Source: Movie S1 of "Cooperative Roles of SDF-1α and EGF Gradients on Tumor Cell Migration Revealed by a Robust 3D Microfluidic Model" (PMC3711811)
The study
The authors embed MDA-MB-231 human breast cancer cells in type I collagen (1.5 mg/ml) in the center channel of a three-channel agarose device, apply gradients or uniform levels of SDF-1α and EGF through the side channels, and track cell migration.

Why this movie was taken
It is the control, with no chemical gradient; in control devices medium was pumped through both side channels. Cells had been in the device for 24 h before imaging, and t = 0 is when side-channel flow began. Bright field, 20× objective, no fluorescent marker. The gel is 3D but one plane near mid-height is imaged. Colored dots and lines are overlaid manual tracks of selected cells; colors are reused between cells and do not report a molecule. Single panel, 120 frames, 16 h; the caption gives 8 min between images (the methods say 5 min). The channel is 400 µm wide; no scale bar or clock is visible. In gradient experiments the gradient runs across the channel width.

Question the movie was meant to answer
Without a chemical gradient, what shapes do the cells take, how do they move over time, and is there any preferred direction?

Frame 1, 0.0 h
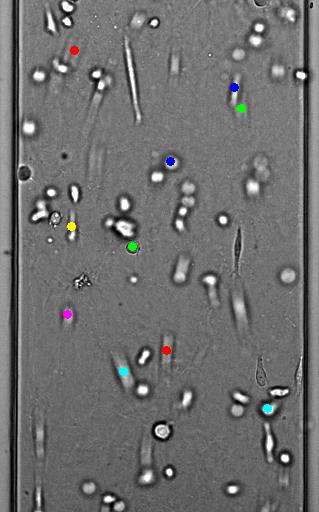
MDA-MB-231 cells are highly invasive, mesenchymal-like breast cancer cells, here suspended in a fibrous type I collagen matrix that they grip, deform and squeeze through. In 3D collagen they are known to switch between two modes. Spindle-shaped mesenchymal cells extend actin-driven protrusions, adhere to fibres through integrins and often cut the matrix with proteases, while rounded, amoeboid cells rely more on actomyosin contractility and weak adhesion. SDF-1α, through CXCR4, and EGF, through EGFR, can bias this machinery. This control supplies neither as a gradient, so it probes the cells' intrinsic shapes, motility and directionality.

After 24 h in the gel, the population is already mixed. Many cells are compact and round or slightly oval, while others have polarized into spindles, including one very long, thin cell and several with tapered ends. Cells lie at many depths, so soft outlines reflect focus and only the sharper cells can be classified confidently. Most spindles lie roughly along the channel, at right angles to the axis a gradient would take; collagen fibres aligned during gel filling could cause this, but fibres are not resolved here. One granular, fragmented body is probably a dying cell. The tracks are only starting points, so orientation is visible but migration is not yet.

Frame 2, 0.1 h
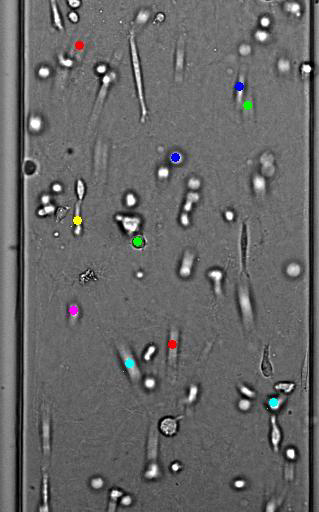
The cells are remodelling their surfaces within one 8-min interval, but no net migration is evident yet. The channel walls and nearly every cell shift together, so this is a whole-device displacement, and most of the apparent movement in the tracks comes from it.

Against that common shift, the small granular cell in the cluster near one wall changes from round to angular with pointed corners. This fits actin-driven protrusions pulling on collagen, although the contacts are not resolved. A large round cell farther down the channel now shows a short, thin projection from one side, while its body stays round. The long spindle keeps its length and axis but shows a forked tip, perhaps two small protrusions sampling fibres. Several cells also look sharper, so a slight focus change may have revealed some of these processes rather than the cells having just made them.

If real, these changes show that shape can change in minutes without a supplied gradient, before the cell body moves.

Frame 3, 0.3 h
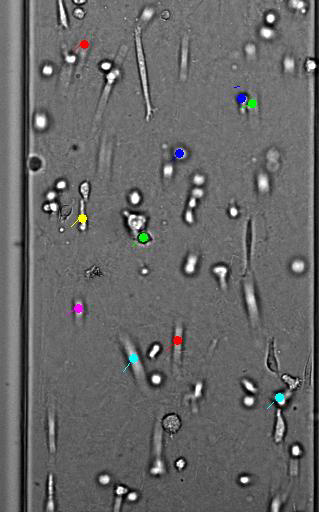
The cells keep reworking their protrusions, but almost none has moved through the gel. The channel walls and most tracked cells again shift together, so the short parallel tracks still record device drift rather than migration.

The long spindle keeps its length and axis, while its forked tip spreads and one side branch becomes clearer. Its persistence supports the earlier reading of a cell testing several footholds, probably through actin-driven branches competing for collagen adhesion. The large round cell no longer shows its thin projection; if this is not lost focus, the cell withdrew it within minutes, without polarizing.

The clearest exception is a tracked spindle in the upper part of the channel, near the wall farther from the granular cluster. It now looks compact, and its marker shifts along the channel relative to its neighbours. Actomyosin-driven retraction of one end could explain both, though refocusing contributes, and shortening alone can move a cell's centre without true migration.

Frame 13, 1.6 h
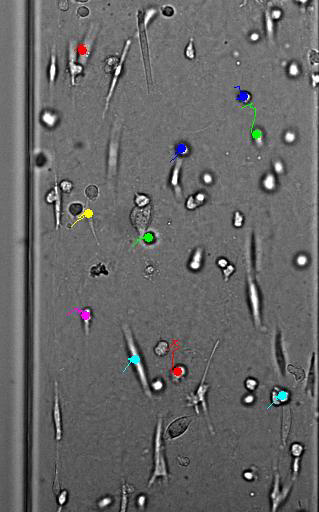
The cells now begin true migration in bursts, with elongation and contraction alternating. The tracked spindle at mid-width in the lower half creeps along its axis, then collapses within about 10 min into a compact body near one end, carrying its marker roughly 30 µm. Rear adhesions probably release and actomyosin then pulls the tail in. Another tracked cell, beside the compact one noted earlier, covers about 40 µm the same way along the channel, mostly between 0.7 and 1.2 h. Most other tracked cells barely move, as does the fragmented body, so drift cannot explain these steps.

Shape changes go both ways. The large round cell roughens, then polarizes into a two-pointed, oblique spindle, while a cell beside the near wall elongates along it. The angular granular cell rounds up again, and the long spindle loses its fork, though defocus contributes.

Right of centre, a T-shaped cell rounds by 0.9 h and appears as two adjoining bodies by 1.2 h, probably a division. Two long steps do not yet establish a preferred direction.

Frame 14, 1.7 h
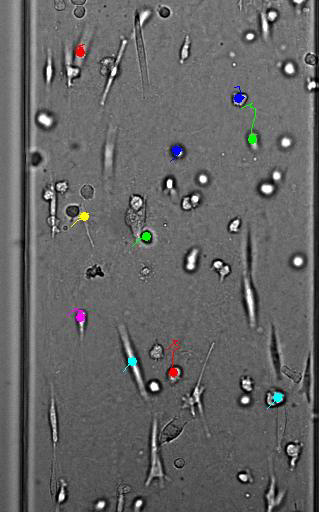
The cells continue their contraction-and-extension cycles, but no tracked cell makes another long step: their markers mostly follow the shift shared with the channel walls. The clearest event is in the untracked spindle just below a tracked round cell at mid-width. Within about 8 min it draws in its upper extension and roughly halves its length, ending as a compact body with two short processes at the opposite end. Probably its upper adhesions released and actomyosin pulled that end in while the forked end still held collagen. The body moves only a few micrometres beyond the drift, so this is shortening more than migration.

Near the far wall, low in the channel, a round cell similarly loses most of the thin link toward its branched neighbour. Others extend instead: a pear-shaped cell near the top becomes a short spindle, and two adjoining cells right of centre push out short processes. If these are the suspected daughters, they are probably re-adhering after division. Neighbours are unsynchronized, which favours cell-intrinsic cycling over a shared directional cue.

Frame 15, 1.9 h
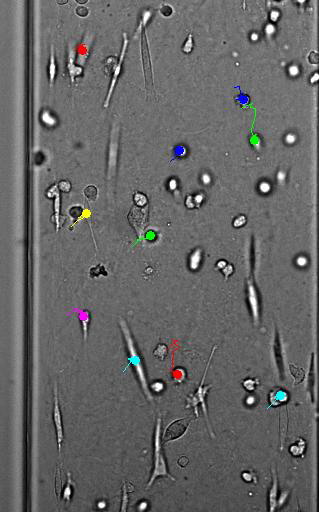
The cells continue the same reshaping, with contraction more evident than migration. No tracked cell makes a long step, and most markers stay within a few micrometres of the shared shift.

The untracked angular cell just above the long spindle in the far half becomes a smooth, tilted oval within 8 min, and its body moves about 7 µm beyond the drift. Probably it drew in its short protrusions while cortical actomyosin tension rounded the body. Nearby, a bright oval cell becomes rounder and shifts about 8 µm toward mid-channel, widening the gap to its neighbour. It shows that small displacements across the channel also occur without a gradient, although contraction or defocus could shift its apparent centre.

Lower, near the far wall, a tailed round cell loses its downward process and becomes compact and lobed, whereas a smooth-edged neighbour higher up becomes irregular. The suspected daughters remain adjoining and keep their downward process, consistent with continued adhesion, but they have not separated.

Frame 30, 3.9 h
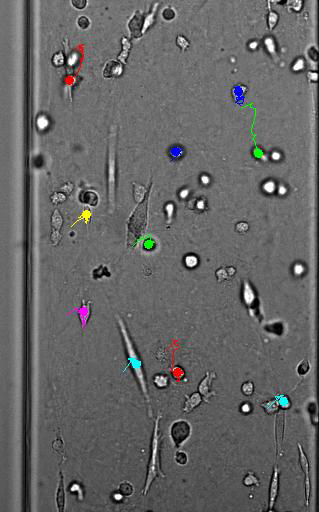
The cells make large shape and position changes over these two hours, in opposing directions along the channel. The long spindle in the far half, treated earlier as one cell, is probably two aligned cells at different depths. The upper one shortens, rounds by 3.0 h, then slips past its neighbour, ending tens of micrometres down-channel. Just below them, another spindle rounds up and moves up-channel. Contact guidance by aligned collagen could set this shared axis without choosing a direction.

Near the top, two long spindles collapse by about 3.2 h, one drawing up-channel; probably adhesions at one end release under actomyosin tension. The tracked cell beside them steps down-channel, mostly between 3.2 and 3.5 h, whereas most other tracked cells barely move.

In the near-wall cluster, a spindle shortens by 2.3 h into a compact head with a tapered tail, and head and tail become two adjoining bodies by 3.0 h. This could be a division, since some MDA-MB-231 cells in collagen stay elongated while they divide (PMC4872764), but no single rounded stage is seen and a second small cell may already have lain against the spindle, so two overlapping cells drawing apart is as likely. The earlier suspected daughters remain attached, with an indistinct boundary, so their division is still unproven.

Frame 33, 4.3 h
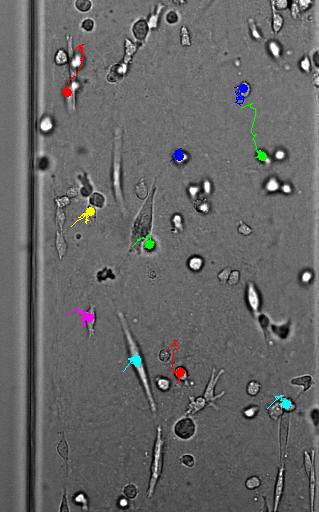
The cells continue to reshape quickly and locally, and only a few translocate. The suspected daughters in the near-wall cluster stay adjoining but lengthen together from roughly 50 to 70 µm along the channel. This fits two cells gripping collagen and spreading, but it does not show whether they are sisters. The cell just above the large dark round cell, in the lower half, extends a branched process, while the dark cell loses its tail and rounds within 8 min.

In the central cluster, a bright cell stretches into a tilted spindle, then draws in its lower end and finishes slightly up-channel. Its nearest neighbour shifts down-channel, as does the tailed cell below, so no shared cue is evident. Near the far wall, a teardrop cell becomes a wedge lying across the channel, so the along-channel orientation is not obligatory.

The tracked spindle near the top keeps creeping down-channel, about 15 µm beyond drift. Most other tracked cells stay nearly still, including the earlier long-stepper, suggesting that motility remains episodic and unequal between cells.

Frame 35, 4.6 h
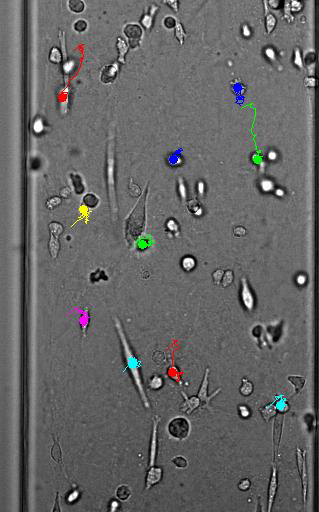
The cells continue to switch between elongated and compact forms without a common direction. The clearest case is the long spindle beside the large dark round cell, low in the channel. It is still slender at 4.4 h, with small side bumps, but 8 min later its down-channel half has become a polygonal body, while the up-channel half keeps its slender form and its place. Probably two aligned cells overlapped here, and the lower one let go of the collagen and drew its cortex into a compact shape, by contraction or on the way to mitosis. A single cell pulling its contents toward a better-anchored end cannot be excluded.

The suspected daughters in the near-wall cluster shorten back from about 70 to 50 µm and lose contact with the cell above, so their earlier spreading was reversible. In the far half, a dark cell detaches from a bright spindle's tail and compacts down-channel by 4.4 h. In the central cluster, an angular bright cell becomes a spindle, shifting roughly 9 µm toward the near wall beyond drift.

The tracked spindle near the top creeps about 6 µm farther down-channel; most other tracked cells stay nearly still.

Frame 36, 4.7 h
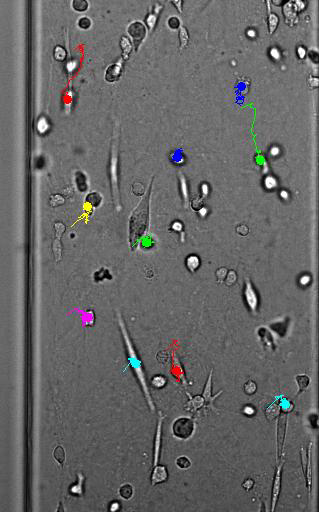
The cells keep extending and contracting out of step with one another, with little translocation beyond the shared drift. The tracked cell at mid-width in the lower half lengthens from a compact body into a spindle while its marker only follows the drift, so it polarizes before it moves. At the same time, the tracked spindle near the near wall, below the fragmented body, shortens from roughly 40 to 25 µm and becomes blocky, probably by actomyosin contraction after its tips let go.

Small protrusions also appear. A bright cell in the central cluster replaces its short lobes with one slender down-channel process, and the round cell below it gains a small pointed tip, both probably actin-driven, although defocus limits detail. Near the far wall, the wedge lying across the channel becomes pear-shaped, so that orientation was brief.

The polygonal body low in the channel keeps rounding, while the slender spindle above it neither shortens nor follows, which favours two separate cells. The tracked spindle near the top advances only 2–3 µm, within tracking uncertainty.

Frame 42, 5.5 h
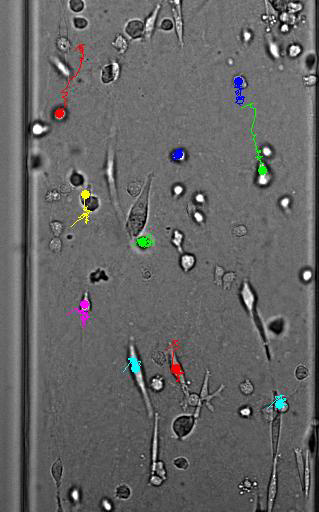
The cells now divide, die and migrate side by side. Low in the channel, the polygonal body rounds up, shows a bright band across its middle at about 5.0–5.1 h, and is two bodies by 5.2 h. The band is probably the metaphase plate, although chromatin is unlabelled, so division follows the first rounding by roughly 40 min. The slender spindle above keeps its form and is probably another cell.

At 4.8 h two other cells break up within the same 8-min interval: a small cell low in the far half and a pear-shaped cell at the top near the far wall each turn into a cluster of beads that persists, probably apoptotic blebbing.

In the central cluster, the bright cell's down-channel process lengthens until 5.0 h; its body then flows into it, ending roughly 15 µm down-channel. Probably the process found firm adhesion before actomyosin drew the body along. Near the far wall, a dark irregular cell stretches into a roughly 70 µm spindle behind a bright one, and the large dark round cell extends a process to the branched cell.

Tracked cells move in opposite directions. The spindle near the top advances about 20 µm down-channel and rounds by 5.2 h. The blocky cell near the same wall and the tracked cell in the near-wall cluster move almost as far up-channel, the latter mostly in one step at 5.2 h, which argues against a common cue.

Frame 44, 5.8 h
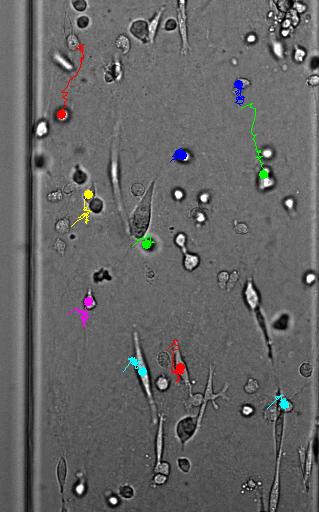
The cells keep remodelling locally, and cell-cell contacts change more than positions do. In the near-wall cluster, the suspected daughters pull apart, leaving a narrow gap as the lower one becomes angular. Each is probably gripping collagen on its own, although their common origin remains unproven.

Low in the channel, the two newly divided bodies settle into two rounded cells with a distinct boundary, still touching. The spindle above them keeps its length and place, which again marks it as a separate cell rather than a tail.

In the central cluster, the bright cell loses its lobes and rounds, yet a thin bridge still joins it to the cell below. Probably cortical tension smoothed it while adhesion held the link.

The long tracked spindle at mid-width in the lower half extends, chiefly at its up-channel tip, while its marker moves several micrometres down-channel. The tapered tracked cell near the near wall instead creeps about 7 µm up-channel. These small, opposing movements still show no shared direction.

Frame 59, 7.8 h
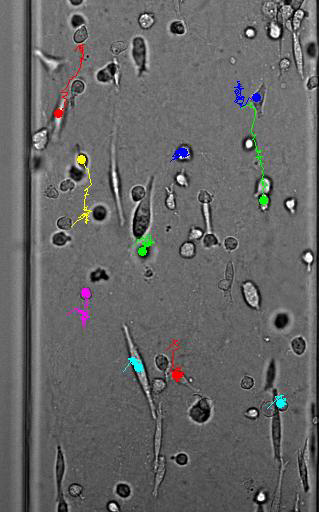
Several cells now complete real migration steps, and they go in different directions. The tracked cell in the near-wall cluster climbs about 50 µm up-channel past the dark round cells, mostly between 6.7 and 7.5 h. In contrast, the dark spindle trailing the bright one in the far half detaches by 6.9 h, compacts, and re-elongates tens of micrometres down-channel; its bright neighbour shortens into an oval in place. Probably their contact or tail adhesions failed under actomyosin tension.

The tracked cell high in the far half first moves down-channel, then after 7.1 h turns and shifts roughly 25 µm toward the far wall while drifting back up-channel, becoming angular. Sizeable movement across the channel therefore needs no supplied gradient.

Low in the channel, the branched cell retracts its arms and, by 6.7 h, collapses against the large dark cell; overlap in depth or cell-in-cell uptake cannot be distinguished. The two daughters nearby stay together but taper and line up below the spindle, their boundary no longer clear by 7.5 h, as they probably re-adhere and spread along collagen after mitosis.

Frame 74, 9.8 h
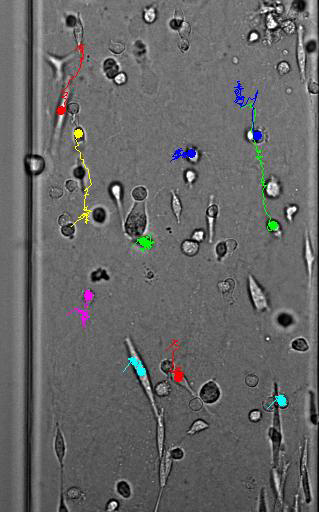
The cells keep taking long steps in opposite directions, some with changing contacts. The tracked cell in the near-wall cluster climbs another 35 µm or so up-channel, mostly between 8.1 and 9.1 h. Meanwhile the round cell above it sends a process down and moves to meet it, and a thin strand joins them from about 8.9 h. Probably the strand is a protrusion that found the neighbour, although whether it pulls is unknown.

In the far half, both tracked cells instead move down-channel. The upper one rounds by 8.1 h and travels about 50 µm while compact, so migration here does not require a spindle shape.

The slender spindle left of centre collapses within about 8 min, just before 9.8 h, into a bright round body with a trailing process. Its upper adhesions may have released under actomyosin tension, or the cell may be rounding for mitosis; this frame cannot tell them apart.

Low in the channel, a wedge-shaped cell emerges beside the large dark cell by 9.1 h and separates from it. If it is the branched cell that disappeared, overlap is likelier than lasting uptake, though division is not excluded.

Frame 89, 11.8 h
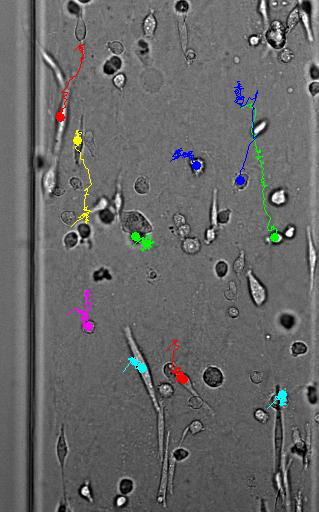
The cells both divide and migrate here, and another division can be followed clearly. The bright cell above the large granular cell loses its trailing process and rounds by 10.2 h, becomes two adjoining bodies by 10.5 h, and by 11.6 h these have parted into two small, tapered cells. Its collapse from a spindle was therefore probably mitotic rounding, followed by daughters re-adhering to collagen.

In the near-wall cluster, an untracked dark cell stretches, then travels roughly 80 µm down-channel along the route its tracked neighbour had climbed. The two may share a collagen track, guiding axis but not direction. That tracked neighbour stops climbing and elongates, while the cell linked to it by a strand moves down beside it.

The tracked cell below reverses, retracing about 45 µm down-channel, mostly by 11.2 h. In the far half, the upper tracked cell moves some 65 µm down-channel and toward mid-channel, leaving its bright neighbour behind, so their proximity did not hold them together.

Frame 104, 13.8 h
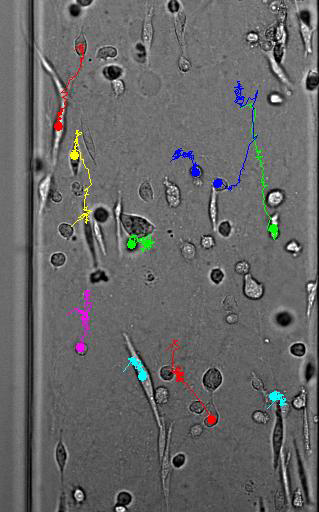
The cells continue their shape cycles, some productive and others not. The tracked cell beside the large round dark cell, low in the channel, already had an oblique process reaching ahead. Between 12.5 and 12.9 h its body moves roughly 55–60 µm to where that process reached, then largely stops. Probably the process secured collagen adhesion before actomyosin drew the body forward.

In contrast, a bright cell in the far half switches repeatedly between spindle and compact, pear-like forms without net displacement. Perhaps neither end holds firmly enough for contraction to gain ground.

Directions remain mixed. A round tracked cell in the near half creeps about 30 µm down-channel without visibly elongating, while a lobed central body, probably two touching or overlapping cells, shifts about 40 µm up-channel and becomes one oval outline. The upper tracked cell in the far half turns after 12.9 h toward mid-channel and reaches a spindle's tip. Near the fragmented body, the dark cell that had run down-channel stretches into a long spindle by 12.9 h.

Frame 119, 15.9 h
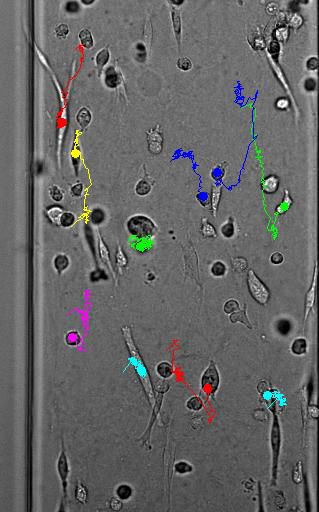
The cells keep migrating in bursts to the end, and several reverse. The tracked cell low in the channel, which had settled after its oblique step, already touches a process of the oval cell above. The two meet, and after 15.2 h it moves up into that cell's outline, ending about 45 µm up-channel. Probably adhesion and contraction along the contact drew it in, though overlap in depth, merging or uptake cannot be told apart. Its earlier foothold was therefore temporary.

The far-half tracked cell that had run down-channel retraces some 35 µm. Mid-channel, one tracked cell creeps a similar distance down-channel while its neighbour moves slightly up. The slender spindle beside the large granular cell shortens and shifts roughly 50 µm down-channel, and the granular cell rounds by 15.6 h; lost contact or mitotic entry could explain the rounding.

Over 16 h, movement mostly follows the channel axis and runs both ways, but not evenly: six of the ten tracked cells lie about 45–150 µm down-channel of their starts, one about 90 µm up-channel and three within 15 µm. Across the channel they scatter both ways. Intrinsic motility guided by aligned collagen could explain the axis; whether the down-channel excess is a real bias or chance cannot be told from ten selected cells.

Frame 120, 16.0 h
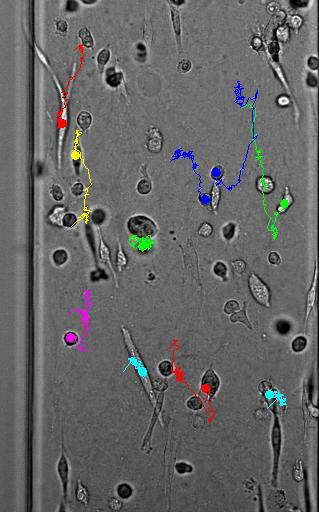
The cells finish as they began, reshaping within minutes while few travel. Fragmented debris and most cells stay within a micrometre or so, so common drift is now small.

Retraction dominates. Below the two central tracked cells, a lobed cell and its dark neighbour both lose their up-channel processes and become compact. Near the near wall, a round cell draws in its tail and shifts about 7 µm up-channel. Probably protrusions lost their hold on collagen and cortical actomyosin rounded the bodies. Another round cell in the far half instead gains short processes, so these cycles remain unsynchronized.

The lower central tracked cell moves about 5 µm and closes the gap to the adjacent spindle, perhaps making contact. The bright round cell near the far wall shifts about 6 µm toward mid-channel without elongating.

The two cells that met low in the channel remain one outline and lose some of their upper taper, which still cannot distinguish overlap, merging or uptake.

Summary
Individual cells anchor protrusions in collagen, contract and sometimes carry the body forward; the integrin and actomyosin steps are inferred, not seen. At 0 h the cells are already a mix of round and spindle forms, and surfaces change within minutes, although focus changes exaggerate some early differences. By 1.6 h elongation, collapse and short bursts of migration alternate. Neighbours cycle independently through 4.7 h, often reshaping without travelling.

Division and death accompany this. One cell rounds from 4.6 h, shows a probable metaphase plate at 5.0–5.1 h and is two by 5.2 h; another collapses just before 9.8 h, divides by about 10.5 h and yields two tapered daughters by 11.6 h. Other divisions are less certain. Two cells break into beads at 4.8 h, probably by apoptosis.

Larger movements follow. One near-wall cell climbs in bursts from about 5.2 h to 9.1 h, while a far-half cell travels compactly down-channel by 9.8 h. At 12.5–12.9 h another moves 55–60 µm to where its process already reached. Several cells reverse, and some, such as the cell tracked beside the large granular cell, hardly leave their place. Reshaping continues at 16 h, with no visible loss of activity.

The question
The movie answers partly. Shapes are clear: round, oval, tapered, branched and spindle cells coexist at 0, 4.7 and 16.0 h, and single cells switch between them; some rounding is mitotic, so round does not always mean a migration mode. Movement is intermittent, unequal and sometimes reversed (1.7, 9.8, 16.0 h). Orientation and travel favour the channel axis, perhaps through collagen alignment: hourly displacements of tracked cells are about twice as large along the channel as across it.

Across the width, where a gradient would act, net displacements go both ways, averaging about 7 ± 9 µm (standard error), so no bias is evident. In the companion SDF-1α gradient movie, by contrast, all ten tracked cells end nearer the high side, by about 50 µm on average before drift correction, two of them by little more than drift. Along the channel the control is less even: at 16.0 h, six of ten tracked cells end about 45 µm or more down-channel after drift correction, and one ends up-channel. A weak cue such as slow flow along the channel is a guess; ten selected cells in one plane cannot separate bias from chance.

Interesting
First, a far-half cell travelled about 50 µm while compact (8.1–9.8 h), so net migration did not require a spindle. It may be amoeboid; confidence in the movement is good, in the mechanism low. Imaging actin and collagen in 3D, with ROCK or protease inhibitors, would test it.

Second, a dark cell ran down the route its neighbour had climbed (9.8–11.8 h). The first cell may have opened or aligned a collagen path, or both followed an existing one. Confidence in a shared path is moderate, since depth is unknown. Reflection imaging of fibres before and after passage, with protease inhibition, would separate these.

Third, a tracked cell entered another's outline after 15.2 h and remained there at 16.0 h. This could be uptake, fusion or merely overlap; I am unsure, and overlap is simplest. Two differently labelled populations, membrane markers and confocal stacks would decide, with longer imaging showing whether they separate.

